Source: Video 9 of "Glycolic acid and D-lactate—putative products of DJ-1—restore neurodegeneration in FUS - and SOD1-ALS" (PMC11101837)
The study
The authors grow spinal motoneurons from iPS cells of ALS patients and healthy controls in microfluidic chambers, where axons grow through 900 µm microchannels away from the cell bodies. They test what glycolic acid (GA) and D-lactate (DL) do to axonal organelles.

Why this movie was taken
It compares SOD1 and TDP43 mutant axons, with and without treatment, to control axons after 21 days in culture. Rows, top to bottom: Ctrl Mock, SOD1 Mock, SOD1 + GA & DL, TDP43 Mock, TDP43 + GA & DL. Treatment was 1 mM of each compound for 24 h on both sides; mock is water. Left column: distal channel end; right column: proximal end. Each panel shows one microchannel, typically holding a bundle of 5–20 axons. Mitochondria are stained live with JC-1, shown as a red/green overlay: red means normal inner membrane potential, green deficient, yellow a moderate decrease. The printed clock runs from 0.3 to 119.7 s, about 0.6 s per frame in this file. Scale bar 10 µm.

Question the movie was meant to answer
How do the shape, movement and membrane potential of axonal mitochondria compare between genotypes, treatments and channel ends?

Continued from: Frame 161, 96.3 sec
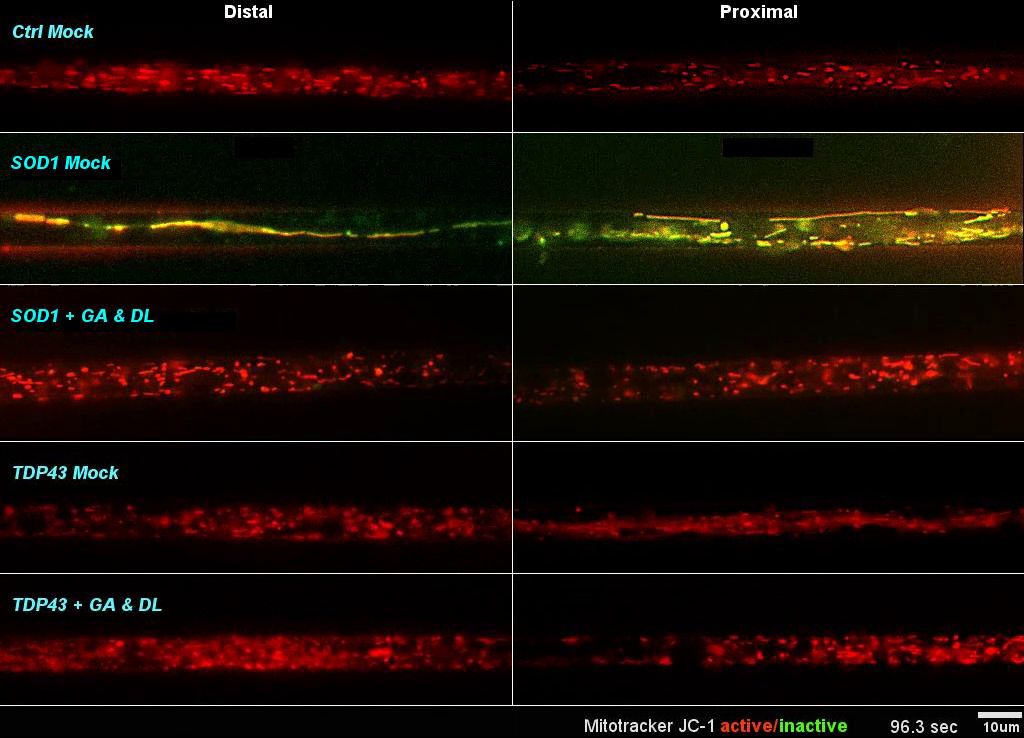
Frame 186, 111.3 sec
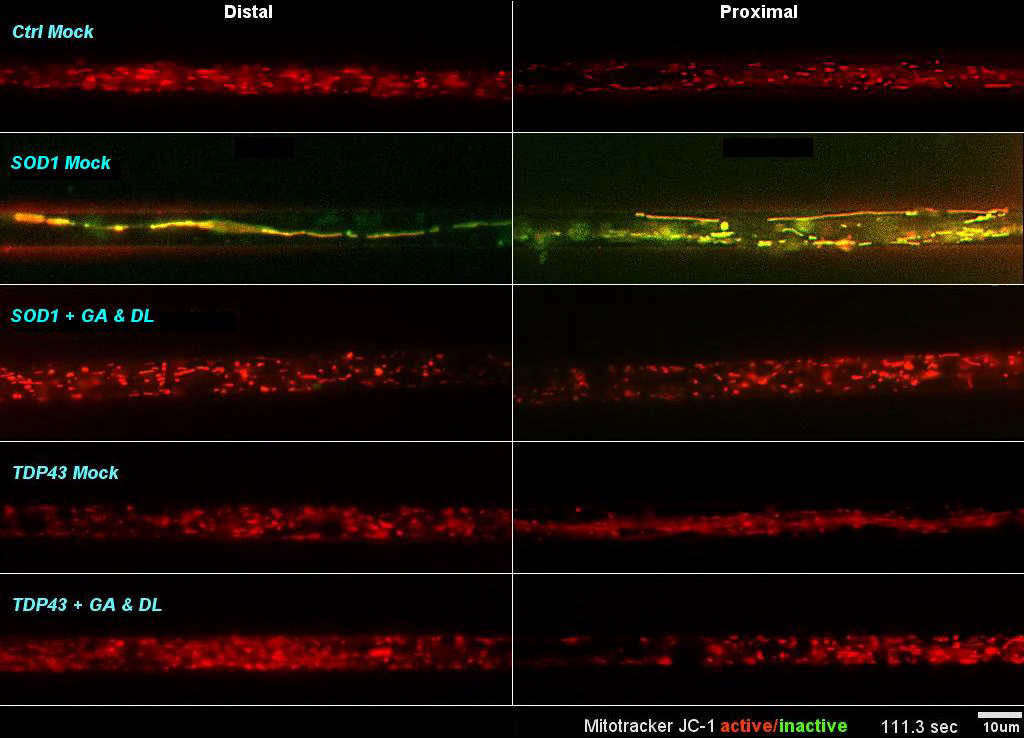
In the untreated SOD1 axons, the front piece of the split proximal strand remains stalled. Its trailing end holds position within about 0.5 µm, the gap to the rear piece stays near 11 µm, and its leading tip still overlaps the short mitochondrion ahead, so motor pull has probably paused or is balanced by tethers. Below it, the slender rod continues toward the cell bodies, if the panel follows the channel layout, but slows to about 0.3-0.4 µm/s and bends as it goes, as if rounding an obstacle or following a curved axon.

At the distal end, a small monomer-rich body leaves the mitochondrion it had merged with and moves about 9 µm away from the cell bodies at roughly 0.6 µm/s, passing a stationary dot. It resembles the one seen crossing the gap earlier, so it is probably one weakly polarised mitochondrion making stop-and-go progress. The strands themselves stay anchored, their breaks unchanged. The thick part of the main strand is now about a third wider than before, with the same total signal and mixed JC-1, which fits local swelling or unbundling rather than fission.

Control rods run both ways. Treated SOD1 axons still carry long runs at both ends, although most of their mitochondria are docked and polarised. Treated TDP43 axons show no run, and their empty stretch stays empty.

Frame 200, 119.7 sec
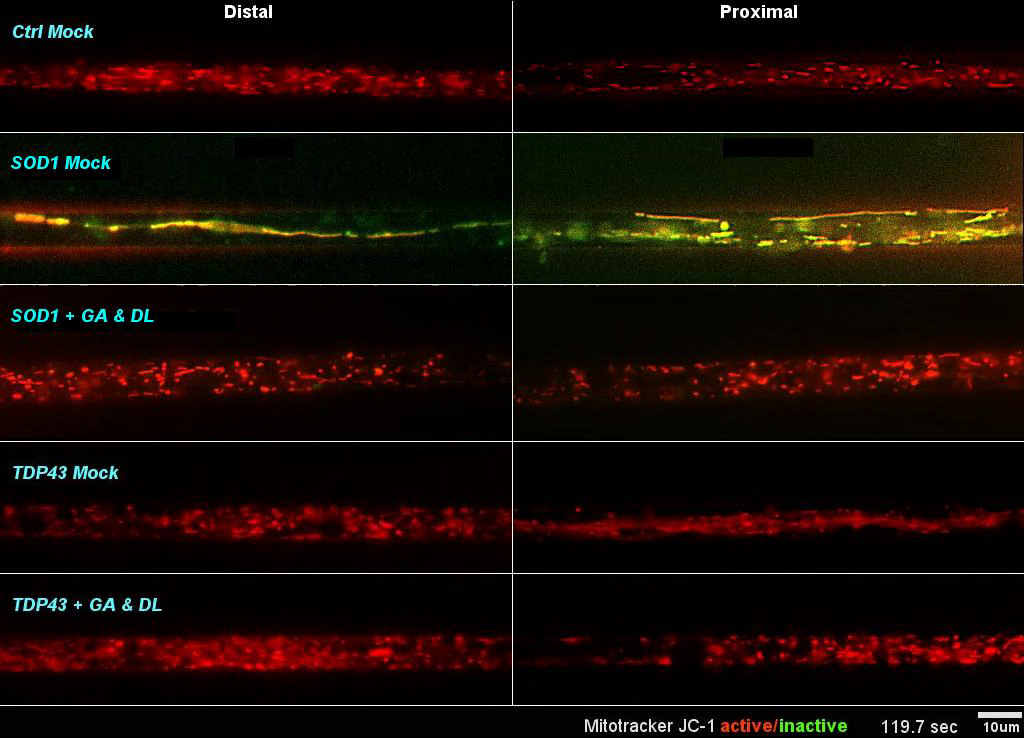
The front piece of the split proximal strand in the untreated SOD1 axons stays stalled, with its leading tip still overlapping the short mitochondrion it met. Its length is near 33 µm and its trailing end advances only about 0.5 µm. The narrow space on the far side of that short mitochondrion lies before the next polarised strand, whose near end has crept slightly closer. So the contact has lasted about 40 s without the two moving together or visibly mixing, which leaves overlap, docking and fusion open.

Below them, the slender rod moves about another 5 µm toward the cell bodies, if the panel follows the channel layout, and aligns with the axon. At roughly 0.6 µm/s this fits dynein transport. The distal strands stay anchored, their breaks unchanged, with the main strand still broadened and its JC-1 signal mixed.

Control rods still run both ways. Treated SOD1 mitochondria remain polarised and mostly docked, but a few continue directed runs. Over two minutes, then, the treated channel resembles control in mitochondrial shape and potential, and in distal motility stands between untreated SOD1 and control. TDP43 bundles stay nearly static with or without treatment although their mitochondria are polarised, so normal potential alone does not ensure transport.

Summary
Axonal mitochondria supply ATP and buffer calcium far from the cell body; motors, docking, fission and fusion set their distribution, and JC-1 reports their potential. From 0.3 s, control axons hold many short, polarised mitochondria, and single ones run both ways at about 0.5-1.4 µm/s throughout. Untreated SOD1 axons hold partly depolarised mitochondria, with long strands that are mostly anchored. One better polarised proximal strand, about 49 µm long, is stretched by about 3 µm between 26 and 37.5 s and splits at about 42-43 s. The rear piece stays put while the front creeps at 0.1-0.2 µm/s, probably toward the cell bodies, overlaps a short mitochondrion from about 80 s and stalls at about 87 s with an 11 µm gap. Short SOD1 mitochondria still travel: a distal one leaves at 53-56 s, a small monomer-rich one makes stop-and-go progress, and a proximal rod probably covers over 30 µm from 70 s. The thick part of the main distal strand broadens by about a third from about 70 s. Treated SOD1 axons hold short, polarised, mostly docked mitochondria with several long runs. TDP43 mitochondria stay polarised and nearly still; in treated axons one runs 30 µm in 53 s. No condition shows a clear change of potential during the movie.

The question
The movie answers this for these channels. Shape and potential are clear at 0.3 s and persist to 119.7 s: untreated SOD1 mitochondria are moderately depolarised at both ends and form long strands, especially distally, whereas treated SOD1 mitochondria are short and polarised like control. TDP43 mitochondria look polarised at both ends without a clear treatment response. Movement differs too. The share of signal moving at 0.25-1.6 µm/s is about 7% distally and 3% proximally in control. In untreated SOD1 it is 0.3% and 1.8%, in treated SOD1 0.7% and 1.4%, and in TDP43 below 0.3% with or without treatment. So treatment goes with somewhat more distal movement in SOD1 but no proximal gain, and TDP43 axons are nearly static despite normal potential. One channel per condition, unequal bundle density, dim compressed TDP43 panels and possibly different display gain prevent general conclusions.

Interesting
1. A long SOD1 mitochondrion or chain is stretched, then splits without visible depolarisation (26-51 s), and only one piece moves. Motor tension against a tether may part it; pulling can trigger Drp1-dependent fission in cell lines (PMC10998583). The stretch and separation are fairly certain, the mechanism is not. Matrix photoactivation before splitting would tell one organelle from a chain; Drp1 labelling and inhibition would test fission.

2. That strand is better polarised than its neighbours, so potential varies within one SOD1 bundle. Healthy and failing axons may lie side by side, or potential may differ within an axon. I am moderately sure of the contrast. Sparse axon labelling with TMRM would separate these.

3. Motility does not simply follow shape or potential. TDP43 mitochondria are polarised yet barely move, while weakly polarised SOD1 bodies still travel (15-27 s, 64-71 s, 84-120 s). Docking, perhaps through syntaphilin, or motor recruitment may limit movement instead; mutant SOD1 is known to lower Miro1 and outward transport (PMC5886184). This is tentative; kymographs from many channels, with syntaphilin knockdown or Miro1 expression, would test it.

